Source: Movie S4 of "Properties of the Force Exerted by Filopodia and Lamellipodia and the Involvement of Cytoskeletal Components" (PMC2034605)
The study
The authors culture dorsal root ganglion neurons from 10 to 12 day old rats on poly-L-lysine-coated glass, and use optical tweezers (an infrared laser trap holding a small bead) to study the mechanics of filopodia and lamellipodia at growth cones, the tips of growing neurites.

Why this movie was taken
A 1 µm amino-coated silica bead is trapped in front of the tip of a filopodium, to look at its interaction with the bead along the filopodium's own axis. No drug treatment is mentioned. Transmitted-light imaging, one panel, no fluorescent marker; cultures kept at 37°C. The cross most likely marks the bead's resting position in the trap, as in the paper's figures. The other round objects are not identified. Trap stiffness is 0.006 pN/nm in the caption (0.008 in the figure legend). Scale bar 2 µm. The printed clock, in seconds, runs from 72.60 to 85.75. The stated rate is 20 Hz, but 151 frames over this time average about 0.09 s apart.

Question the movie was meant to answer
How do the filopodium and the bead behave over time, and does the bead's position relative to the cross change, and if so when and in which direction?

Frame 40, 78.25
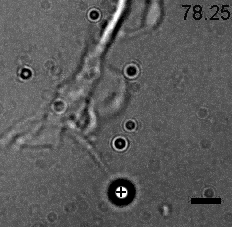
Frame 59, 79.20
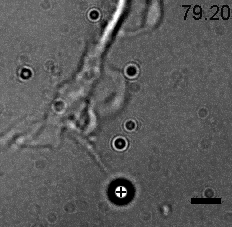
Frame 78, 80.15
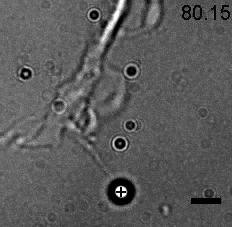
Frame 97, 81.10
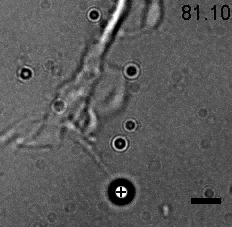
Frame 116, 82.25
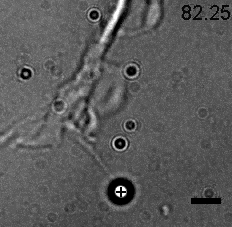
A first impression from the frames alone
The veil margin seems to pivot about a stuck particle, then slip free. Frames: from about 77.5 to 81.85 the thin dark margin slopes from the neck to the lower side of the immobile particle. Its neurite end moves back along the neck while its outer end stays by the particle, so the line tilts. Between about 81.85 and 83.35 the outer end leaves that place, and by 85.25-85.75 the margin is almost perpendicular to its former anchor and lies behind it, nearly level and with a free outer end. The notes found the margin fastest from 81.10 to 82.25, close to this change. Inference: the particle, or an adhesion beside it, may pin the sheet's edge, which swings and then releases stored tension. The notes report the speed but not the pivot or loss of the anchor. Chance alignment of a freely moving edge with the particle is the main alternative.

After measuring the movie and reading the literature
The "stuck particle" is dirt in the optics
A thin sheet at one nerve growth cone does tilt and then shift quickly, but the round particle said to hold its edge is almost certainly dirt in the microscope's optics, because the same ring sits in the same place in one other movie of a different cell.

What could not be tested comes first: there is no empty-field image, defocus series, height measurement or adhesion label, and the motion is seen at one growth cone in one movie.

A thin veil has a dark margin running from the neurite toward a round ringed object. The first reader saw it tilt, its outer end held by the object, then slip free.

The tilt is there. Read by the printed clock, because the frame interval changes twice, the ring-corrected angle rises from about 0° to 25.6° at 80.5 s and returns to about 0° by 83 s. The outer end is slower than the neurite end at 77.4-80 s, 0.5 against 1.3 px/s, but never still. It then reaches about 4-4.6 px/s (0.3 µm/s) at 81-82 s, before the stated release. A synthetic steady edge showed that uncorrected tracking beside the ring is unreliable, while corrected tracking scatters by a few tenths of a px/s. The burst exceeds that scatter; fine differences do not.

The proposed anchor fails. Movie S3, one of five other movies, shows a different cell with the same rings. Three of four strong rings coincide to 0.05 px, the fourth to 0.3 px, and the trapped bead sits at the same offset. This ring's patch correlation is 0.991. In cell-free areas, 21 of 78 spots recur where chance gives 3, while the four darkest S3 dots are absent or much weaker in S4. Two populations are therefore superimposed: one fixed to the camera, one to the dish. Against this, two rings match less well (0.72 and 0.69), one S3 dot patch partly matches (0.55), and S1, S2, S5 and S6 lack the pattern. I put dirt or background residue at 95%.

Nor is the change confined to the ring. The veil's internal fold changes about four times faster at 81.5-82 s, and its margin and rims about two to three times, with slight rises in the neck and growth-cone body and none in the left veil or empty field. A smaller episode occurred near 74.5 s. I infer veil folding or lifting (70%). An unseen adhesion yielding at the veil's corner is possible (25%): margin and rim meet there until about 80.8 s and then separate. The cause is untested.

The paper does not describe this margin; Figure 2d-e shows it only before the burst. The nearest paper opened, PMC4713067, reports cyclic protrusion, retraction and lifting of the same kind of lamellipodia. What remains is ordinary veil motion, seen once, plus a caution that the immobile rings in S3 and S4 should not be read as beads in the dish.

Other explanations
For the ring: a real particle on glass that pinned and released the edge (about 2%; a particle on glass that did nothing about 3%). For: apparent contact in raw frames; outer end lags then catches up. Against: same ring in S3 with another cell and other debris; outer end never stopped. The ring centroid shifted 0.13 px in x and under 0.05 px in y, gradually, as veil brightness beside it changed; I read this as contamination by the veil, not proven.
For the motion: 
1. Whole-veil folding or lifting (about 70%). For: largest change is in the internal fold, rising by about 80.5 s; an earlier smaller episode at 74.5 s. Against: no height data.
2. Unseen adhesion at the corner near (125,73) releases (about 25%). For: slow then fast outer end; margin and rim meet at a corner until about 80.8 s and separate afterwards. Against: no stationary phase; the fold had already begun to speed up; no adhesion marker.
3. Playback, focus or tracking artefact (about 5%). For: frame interval changes at 81.85 s. Against: burst begins earlier and survives clock correction; empty field is flat. Slight neck and growth-cone rises mean a small wider movement is not excluded.

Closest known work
PMC4713067 (opened, passages) is nearest: DRG growth-cone lamellipodia with protrusion/retraction cycles of 86.5 s, retrograde flow 0.08 µm/s, leading edge 30-100 nm/s, and vertical lifting. Same: kind of structure and slow-phase speed. Differs: the brief burst here is about three times faster; no pinning or pivot described. PMC2034605 (source, opened): velocities up to 1.2 µm/s and heights of 1-3 µm for filopodia and lamellipodia, so 0.3 µm/s is within range. PMC3749134 (opened, passages): lamellipodia lift 3-5 µm and retract laterally and vertically. Other search hits were not opened. Nothing biological is left as new; the only residue is the caution that rings in S3 and S4 are not beads.

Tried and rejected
Mirror-image subtraction of the ring left residuals. First S3 background subtraction failed through missing pixels, redone in a check. Columns beyond x=124 discarded: the tracker caught the right rim. Movie S6 bursts appeared only near its trapped bead at 48 s, not comparable. An earlier draft gave the uncorrected synthetic error as 0 to 5.8 px/s; it is -3.0 to 5.75. It also gave the novel case 4% while rating the same idea 30% as a rival; both are now 25%.

